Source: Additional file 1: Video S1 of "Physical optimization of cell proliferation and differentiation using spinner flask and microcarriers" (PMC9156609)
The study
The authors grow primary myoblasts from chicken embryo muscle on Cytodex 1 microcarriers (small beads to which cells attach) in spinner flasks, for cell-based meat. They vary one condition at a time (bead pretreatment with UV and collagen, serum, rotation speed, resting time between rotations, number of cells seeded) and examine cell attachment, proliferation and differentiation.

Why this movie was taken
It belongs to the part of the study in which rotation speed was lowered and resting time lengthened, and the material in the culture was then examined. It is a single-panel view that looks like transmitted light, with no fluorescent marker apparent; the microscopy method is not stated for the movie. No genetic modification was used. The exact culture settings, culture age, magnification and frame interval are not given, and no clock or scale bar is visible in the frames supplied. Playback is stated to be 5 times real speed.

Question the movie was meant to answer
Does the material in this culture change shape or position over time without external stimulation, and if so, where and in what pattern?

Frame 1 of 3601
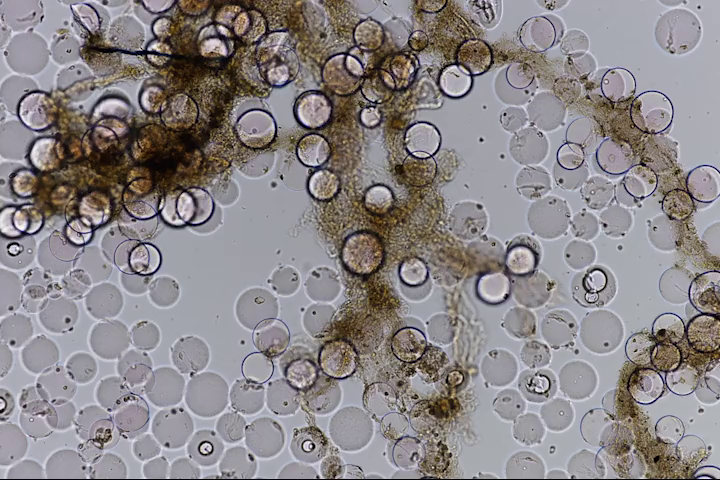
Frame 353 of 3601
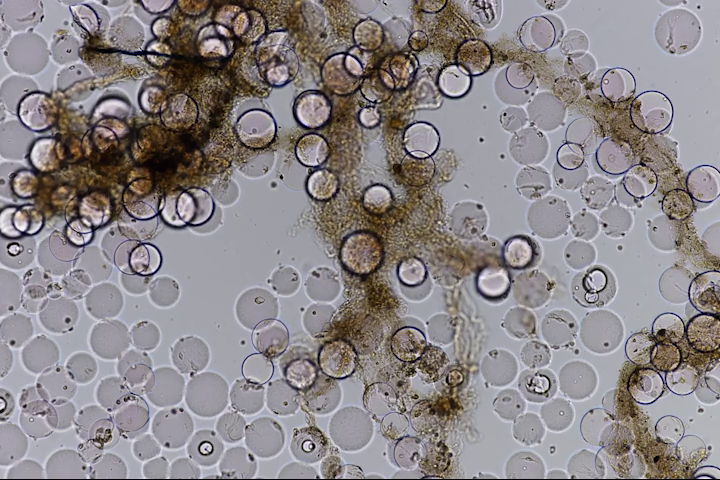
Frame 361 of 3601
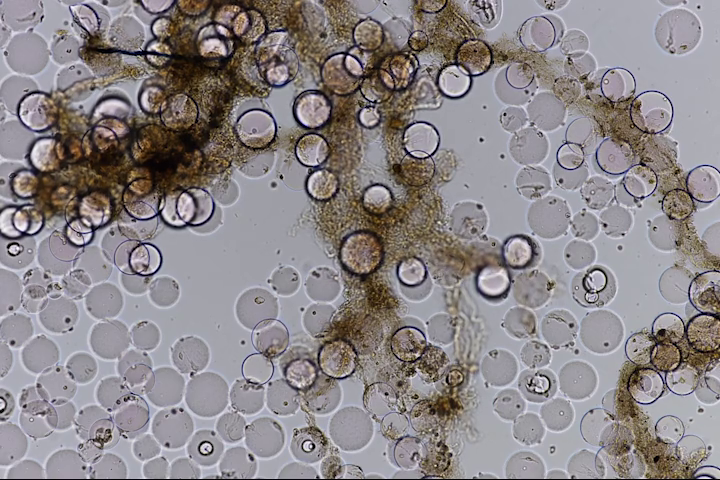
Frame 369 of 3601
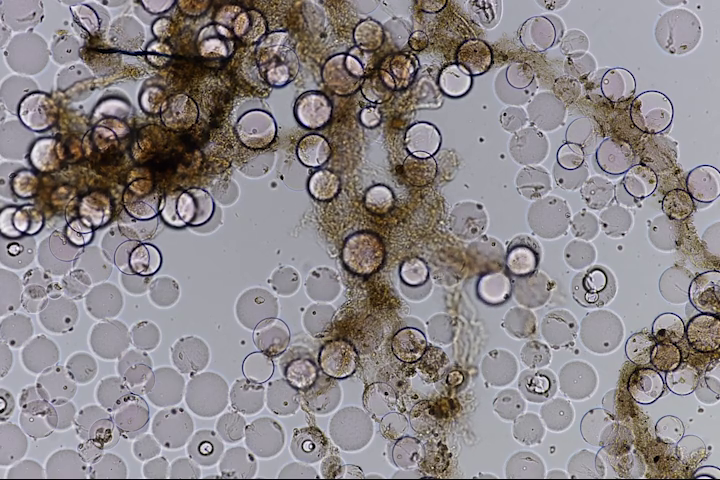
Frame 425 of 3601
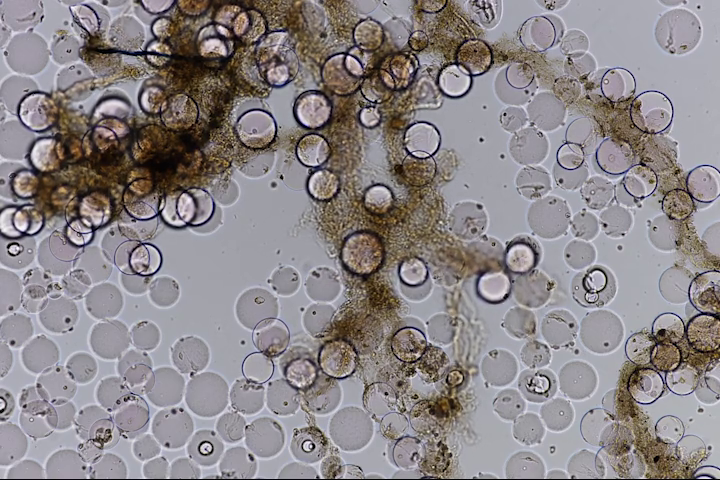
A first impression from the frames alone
Reversed sawtooth: slow steady pull, quick return, no rest, and an outward limit steadier than the inward one. My notes record about 55 cycles in which the tip creeps inward at a nearly constant pace and flicks outward in roughly 7 to 20 frames, with almost no resting phase. Stroke size follows the preceding pull; the outward end point varies less than the inward one, apart from partial resets and one baseline shift. A typical muscle twitch shortens faster than it relaxes. The cord may therefore act as a relaxation oscillator that builds tension by overlapping myotube firing and then loses it together. Alternatively, a normal quick contraction on the branch side always ends near the same shortened position and is slowly stretched back. Little net drift over so many cycles argues against an anchor that simply slips further each time. The background predicts movement without stimulation but not this waveform.

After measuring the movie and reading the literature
Muscle cord creeps one way, snaps back
In one movie of chicken muscle tissue grown on beads, one cord creeps in one direction at a steady speed, snaps back quickly and starts creeping again without resting, about 55-61 times; which of the two phases is the muscle contracting cannot be settled from the movie.

What would settle the mechanism cannot be done here: there is no calcium or force signal, no fixed or drug-treated control, no second movie, and only every seventh frame can be read. What follows is one cord in one movie.

Chicken muscle cells have knitted beads into brown cords, and one cord moves by itself. The first reader saw a backwards-looking rhythm: a slow steady pull, a quick return and no pause. Tracking confirms it. The branch tip made 55-61 strokes, about 59 frames apart. In 54 of 61 the quick phase was 90% done within two samples. Of 24 long pulls only one clearly slowed before the flick. Static beads stayed put. The outward end point was steadier (SD ratio 1.79), although the inward end jumped further in only 37 of 60 successive pairs (p=0.09), so this part rests partly on a few large excursions. The link between stroke size and preceding pull restates that difference. The tip mostly swings sideways and its outward limit drifts.

Which phase is the muscle working? I measured where tissue shortens. In the slow phase the upper-left attachment of the cord shortens, 59 of 59 times. In the quick phase the branch and strand shorten, 55-57 of 57 times, and by more. Each phase therefore has a candidate muscle. Timing leans slightly one way: a mid-cord bead is ahead of the tip in 47 of 53 flicks, beyond what tracking noise gives, while the upper strand trails. But the start of the flick falls in the same sample in 50 of 51 strokes, so drag on the tip could explain part of the lead. Cord and tip both move right in the flick, so the driving change is not confined to the span between them.

I put release of a slowly shortening cord at about 40% and a quick branch-side or off-field contraction at about 38%, which is close to undecided. The reader's threshold version is disfavoured, because the release point is not the steady one; overlapping myotube firing is untested.

The source paper states only that the tissue contracts spontaneously with 'normal contraction function'. All its figures were opened; one shows what appears to be this field as a still, and none plots motion. Sawtooth length oscillation is known in isolated myofibrils, with rapid lengthening. What is left as new is a measured tissue-scale asymmetric waveform, of unknown cause.

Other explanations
R1. Quick normal contraction on the branch/strand side or below the field, then a slow steady stretch-back (about 38%, effectively level with the preferred reading). For: spans there shorten in 55-57 of 57 flicks; a contracted length explains the steady outward limit; stepped rises (e.g. frames 1620-1640) look like summed twitches. Against: mid-cord moves early and strand320 late; bot is no earlier than the tip (21 of 53); the two mid-strand spans lengthen in most flicks (shorten in 15 and 18 of 57); needs a near-constant-speed return. Projected distances are affected by out-of-plane tilt.
R2. Quick contraction within the cord (about 7%). For: cord early. Against: inner spans show no consistent change (ctr-small shortens in 30 of 57 flicks, big-small 24 of 57, cordL-big 28 of 57).
R3. Stick-slip of a contact on the dish (about 12%). For: variable release point; mechanical change near frame 1225, where bot2 largely stops oscillating; outward drift of the tip. Against: return to nearly the same cord position late in the movie (SD 0.078 px).
R4. Stage, flow or codec artefact (under 3%). Static beads are still; six of eight left-cluster LC beads correlate 0.02-0.12 with the tip (LC5 0.19, LC8 0.43, which adjoins the cord) and right-cord beads 0.1-0.3 with very small motion.

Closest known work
Nearest opened: PMC7532212 (passages): spontaneous oscillatory contraction (SPOC) in glycerinated skeletal myofibrils, a sawtooth of sarcomere length. Same class of shape; differs in scale and in lacking membranes and calcium cycling. Whether this movie has the same polarity (slow shortening) is unproven.
PMC6597731 (passages): rapid sarcomere-lengthening waves in SPOC, modelled as reversal of power strokes; not tissue.
PMC9156609 (source, opened in part): same tissue, spontaneous contraction stated, no waveform.
PMC10427763 (passages): light-driven myotubes with contraction and relaxation times; no such sawtooth in the passages read.
PMC8173222 (passages): chick cultures contract spontaneously; no waveform in the passages read.
Not opened (search openings only): PMC7687892, PMC8664257.
Left as new: only the measured tissue-scale asymmetric waveform in one cord. Ten searches, matching titles and abstracts, found no such trace in cultured skeletal muscle.

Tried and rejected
- Exponential elastic return: not seen (1 of 24 long pulls clearly slowed).
- Fixed-position release threshold: not supported, though the paired sign test is only 37 of 60, p=0.09.
- Stroke against preceding pull as a mechanism test: set aside, arithmetically tied to the limits.
- My earlier claim that proximal-branch contraction is excluded because the strand moves down: withdrawn. small-strand320 shortens in 47 of 57 flicks.
- My earlier reading of the cord's lead as showing where the flick starts: narrowed. The lead exceeds a noise-only null, but onset ties in 50 of 51.
- strand355 lag: 0.027 on 52 usable strokes, earlier in 20; one stroke had no usable value.
- Different coupling in the two phases (regression slopes): an artefact of noisy small steps; whole-stroke gains match (tip 3.76 slow, 3.99 quick).
- Lower-bead jerk before the flick: partly convex coupling to the cord; not pursued.
- Divergence maps: dominated by bead rims.
- Left cluster as a second example: irregular, not a clear repeat.
- Full-rate timing: frames unavailable.

